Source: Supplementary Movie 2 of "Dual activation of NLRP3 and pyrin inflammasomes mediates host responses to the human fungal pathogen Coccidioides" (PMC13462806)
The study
The authors culture mouse immune cells with different forms of the fungus Coccidioides and test how the cells and the fungus affect each other. The fungus is inhaled as small spores, 3–5 µm, called arthroconidia. In a host it can take a round, walled form called a spherule, which can contain endospores; in soil it grows as filamentous mold (mycelia).

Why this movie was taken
It is part of the work on cultures given both live and killed spores. Wild-type mouse bone marrow-derived macrophages were infected with live arthroconidia (0.01 per macrophage) plus formalin-killed arthroconidia (1 per macrophage). There is a single panel: a grey transmitted-light image with green overlaid. Green is autofluorescence, which the authors use to outline the spherule wall; it is not an added dye. One frame every 8 h for 64 h, 9 frames, with the clock printed at top left. Scale bar 200 µm (printed as "µM"). The fungal species is not stated for this movie, and no comparison condition is shown.

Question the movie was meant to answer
What happens to the fungus and the macrophages over time when live and killed spores are present together?

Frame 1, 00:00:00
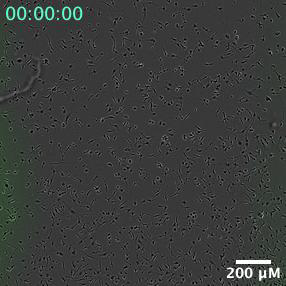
Bone marrow-derived macrophages share this culture with two kinds of *Coccidioides* spore. About one in a hundred of the spores is alive and able to grow, while the killed ones should still carry wall molecules that macrophages can bind. In other work, Dectin-1 recognises fungal wall glucan, and macrophages take up particles the size of endospores but not spherules 70–100 µm wide (PMC9746810). Uptake need not end in killing: arthroconidia alone in macrophage medium mostly made hyphae, whereas contact with, and uptake by, live macrophages steered many into spherules and delayed hyphae (PMC13251436). The experiment asks which path the rare live spores take, and how the macrophages fare, when most of the fungal particles are inert. The killed spores could prime the macrophages or occupy their phagocytic capacity; either is a guess at this point.

At time zero the macrophages form a well-spread, adherent but not confluent layer, with many elongated cells among rounder ones and bare substrate between them. No spherule or hypha is evident: autofluorescence is only a diffuse haze at the margins, probably background, with no walled outlines. Spores of 3–5 µm are too small to identify here, so uptake cannot be judged.

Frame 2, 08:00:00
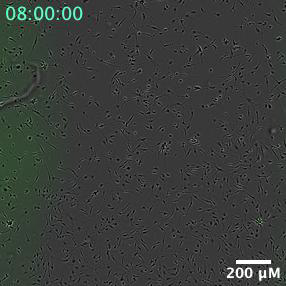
The macrophages are moving and remodelling, and some are drawing together into compact groups, while the fungus shows no recognisable growth yet. Many cells look longer and more spindle-shaped than at the start and have rearranged across the dish, with no obvious loss of cells. That lengthening need not be a response to fungus, because uninfected macrophages in another movie of this study also elongate and align within 8 h. At several places where a loose group already sat, the cells are now packed more tightly, some in rosettes with processes pointing outward. Macrophages may gather like this around clumps of spores, following signals from cells that have bound fungal wall, but the frames cannot show a spore at each centre, and simple cell-cell adhesion would also fit.

One such group now contains small autofluorescent specks. These could be clumped spores, the first swelling of a live one, or the macrophages' own autofluorescence; no ring-shaped wall marks a spherule, and no hypha is evident. The broad haze has spread inward without outlining any structure, so it is not evidence of fungal growth.

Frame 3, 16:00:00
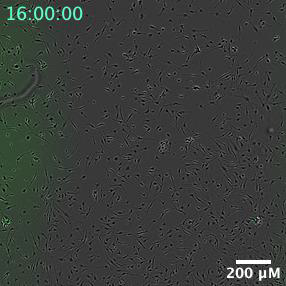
The macrophages keep gathering into discrete groups, and a second group now carries autofluorescence. That group, near the dish region with the strongest haze, was already compact eight hours ago but showed no distinct specks, so here clustering came before detectable signal. The first autofluorescent group has kept its signal in about the same place, which makes a passing fleck less likely and suits material held within the cluster.

Several other groups have become rounder and tighter without gaining signal. One guess is that macrophages cluster around killed and live spores alike, and only a few clusters contain a live spore building new wall. Clumped spores or stressed, autofluorescent macrophages could look the same, because no walled ring is resolved and no hypha is evident.

Between the groups, macrophages remain spread, many still spindle-shaped, and have shifted position with no obvious loss. Any fungal growth has therefore not yet visibly harmed the layer.

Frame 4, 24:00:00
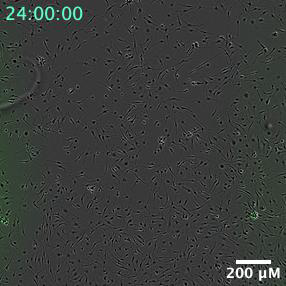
The macrophages are concentrating around the first autofluorescent focus, which has drawn into a tighter, brighter knot than eight hours ago. Spindle-shaped macrophages now lie radially around it, as if orienting toward it. That fits a local attractant, perhaps chemokines from macrophages holding fungal wall, though cells pulling on one another could also produce the pattern. The stronger signal could be a live spore building wall or simply the same material packed closer; no walled ring or hypha is evident. The second autofluorescent group persists at about the same place.

Clusters without signal are less stable: a large central one has shrunk and loosened, while others, including one lower in the layer, have tightened. Macrophages therefore seem to join and leave, and lasting clusters may need a persistent stimulus, which is a guess. Elsewhere the layer remains well populated, with many long, locally aligned cells. The diffuse haze has receded on one side while both foci remain, supporting its reading as background.

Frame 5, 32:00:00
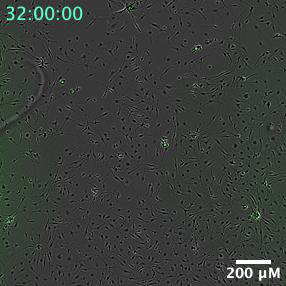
Fungal wall probably now accumulates at several separate sites: five more macrophage groups or small cell clumps have become autofluorescent since 24 hours, and the first two foci persist. The central, upper and top-edge groups were already compact before gaining signal, so clustering again preceded it. The simplest guess is that live spores within these groups are swelling into young spherules on a similar schedule. The rarity of the foci fits: at 0.01 live spores per macrophage, the roughly 700 to 900 cells in view should host about eight, whereas killed spores should be nearly as numerous as the cells. Stressed, autofluorescent macrophages remain possible, since no wall is clearly resolved.

Other groups stay unlabelled, so clustering does not require detectable fungal growth. Around the first focus, spindle-shaped macrophages remain radially arranged. Long bright processes extend from the top-edge group, but they could be stretched macrophages or hyphae. Macrophages elsewhere remain spread and abundant, without widespread loss.

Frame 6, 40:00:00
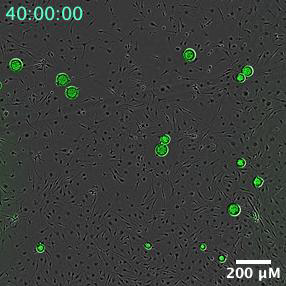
The live spores have taken the spherule path: fifteen round, walled, autofluorescent bodies, roughly 40 to 80 µm across, plus one cut by the field edge, now sit in the layer, with no hypha evident. A 3–5 µm spore reaching 80 µm has grown several thousand-fold in volume, presumably by water uptake and wall synthesis. In other work, uptake by live macrophages promotes this switch, and young spherules lie mostly inside macrophages on day 1 and outside on day 2 (PMC13251436); these large, exposed bodies would fit that escape, though their earlier location is unseen. The wide size range argues against my earlier "similar schedule".

The paired foci at upper left, the upper group and the central group have spherules in or near their former places, so they probably held live spores. However, ten of the fifteen arose where no signal was detectable eight hours ago, so most early growth was invisible or some spherules drifted in. The top-edge focus has gone without a spherule, and the two earliest foci remain autofluorescent cell clumps without one in place; their glow was probably macrophages or packed spores, contrary to my fungal reading.

The central macrophage cluster is gone around its spherules, as if outgrown or dispersed. Macrophages elsewhere remain spread and abundant, so spherule growth has not caused widespread loss.

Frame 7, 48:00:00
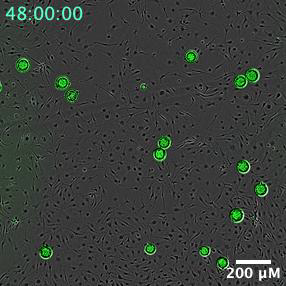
The smaller spherules are catching up in size while the largest have nearly stopped growing, so spherules probably enlarge quickly and then approach a limit near 80 µm. Those that were about 40–55 µm wide at 40 hours are now roughly 65–80 µm, about a threefold or greater rise in volume. The wide size range at 40 hours therefore partly reflected staggered starts. One small spherule, about 40 µm wide, has newly appeared above the central pair, either a late starter or one that drifted in; the others can be followed with only slight displacement.

Many interiors look granular, with autofluorescence concentrated inside the wall. That could be cytoplasm beginning to divide toward endospores, but focus could look similar, and no spherule has visibly ruptured.

Macrophages remain abundant without forming a continuous coat around the spherules. Of the two earliest autofluorescent clumps, the first has dimmed to about a third of its 40-hour signal while the second still glows as before. Neither has produced a spherule in place, which further weakens the idea that they held growing fungus.

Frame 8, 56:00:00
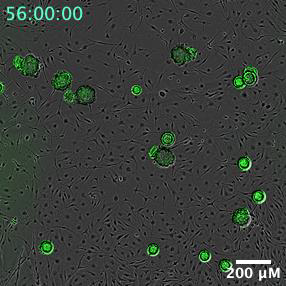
Several spherules have ruptured and released their contents, completing one round of the parasitic cycle in this dish. At about six sites a coarsely granular ball roughly 110 µm across has replaced a smooth spherule of about 75–80 µm. At upper left, upper centre and the central pair, the ball sits beside a smaller, brighter, folded body, best read as the emptied wall. The grains are probably endospores, which supports cytoplasmic division as the cause of the earlier granularity. They stay clumped, perhaps held by matrix from inside the spherule. The balls glow less than the shells, as expected if most autofluorescence is in the outer wall.

Rupture is staggered: the lower spherules are mostly intact, while the late small one has grown from about 40 to 60–70 µm. The right-hand pair's upper member now has concentric outlines, possibly an opening wall.

Long, thin strands, probably hyphae, now rise from the lower-left edge of the layer, where none was seen eight hours ago. The only spherule near them is intact, so they probably come from a spore or mycelium outside the field rather than from endospores released in view.

Macrophages remain abundant, with a few processes reaching spherules, but neither clear endospore uptake nor widespread death is visible.

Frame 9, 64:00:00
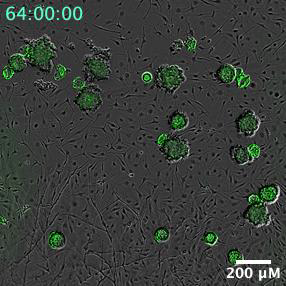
The fungus now seems to follow two programmes at once: spherules keep opening, while the lower-left strands have become a network of long, branching filaments, probably hyphae, running for hundreds of micrometres. Stretched macrophages rarely reach that length with side branches. In other cultures macrophages delay hyphae (PMC13251436), so late hyphae beside spherules need not mean that the macrophages failed everywhere. The origin is unknown, but the strands first rose from the edge of the field, which points to arthroconidia or a mycelium outside it.

The balls released by 56 hours have grown from about 110–120 to 160–170 µm with scalloped rims, as expected if the endospores are enlarging, though loosening would contribute. Loose, weakly autofluorescent grains near some balls may be dispersing endospores. Further spherules have emptied at the left edge, in the right-hand pair and below that pair, each leaving a bright wall beside a dimmer ball. Once a shift of the whole field is allowed for, most emptied walls lie where their spherules stood, whereas several balls have moved, so the shells may adhere while the contents come loose. Lower spherules have become larger and grainier, while the late small one has barely grown.

Macrophages remain abundant, neither visibly clearing the released material nor widely lost, so they have not contained the fungus here.

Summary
Macrophages in this culture gathered around local sites while rare live spores grew, almost unseen, into spherules. From 8 to 32 h the macrophages formed compact groups, some with radially arranged neighbours. A few groups became autofluorescent, but the two earliest never produced a spherule in place. By 40 h fifteen walled spherules, 40–80 µm wide, were present with another at the field edge, ten of them where no signal had been detectable at 32 h. A spore of 3–5 µm must enlarge several thousand-fold in volume to reach 80 µm, presumably by taking up water and building wall. Smaller spherules caught up by 48 h as the largest slowed, and many interiors became granular, consistent with cytoplasm dividing into endospores. By 56 h about six had opened, several leaving bright emptied walls beside grainy balls, probably clumped endospores, and probable hyphae rose from the lower-left edge. At 64 h more spherules had opened, the earlier balls had widened from about 110 to 165 µm, and the hyphae formed a branching network. Macrophages remained abundant, without visibly containing the fungus.

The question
The movie answers this partly. It clearly shows the fungus completing growth and release among macrophages: spherules are absent as resolved structures at 32 h, numerous at 40–48 h, and opened at 56–64 h. Macrophages cluster early (8–32 h), then persist around the spherules without forming continuous coats or showing widespread loss. Presence does not establish viability or activation, since neither is labelled. Elongation is not specific to infection, because uninfected macrophages elongate too in another movie of the study. Individual spores are too small to resolve, so uptake, killing and the fate of killed spores remain unknown. In other work, arthroconidia without macrophages mostly made hyphae, and uptake by live macrophages promoted spherules (PMC13251436). The authors report that killed spores enhance spherule formation, but without matched live-only, killed-only or macrophage-free cultures this movie cannot show whether killed spores or macrophages promoted, delayed or left it unchanged.

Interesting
1. The fifteen or sixteen spherules are about twice the eight or so live spores expected for the roughly 700 to 900 macrophages in view. There is thus no sign that macrophages eliminated most live spores. Confidence is low to moderate, because the dose is nominal, one field is small and spherules may drift. Labelling live spores before infection and tracking each hourly would test this.

2. Probable hyphae and spherules share one dish from 56 h, so local conditions or spore state may set the growth form; perhaps spores that escape uptake make hyphae. I am fairly confident of hyphae but unsure of their origin. They entered near an intact spherule at the edge of the field, which makes endospores released in view an unlikely source. A chitin-binding dye, frequent imaging and a wider field could trace each filament.

3. The two earliest autofluorescent macrophage clusters behaved differently without yielding spherules in place: one dimmed by 48 h, the other still glowed at 56 h. They might hold packed killed spores or stressed cells, or have contained a live spore; confidence in any one is low. Differently labelled live and killed spores, plus a macrophage viability dye and confocal imaging, would separate these.

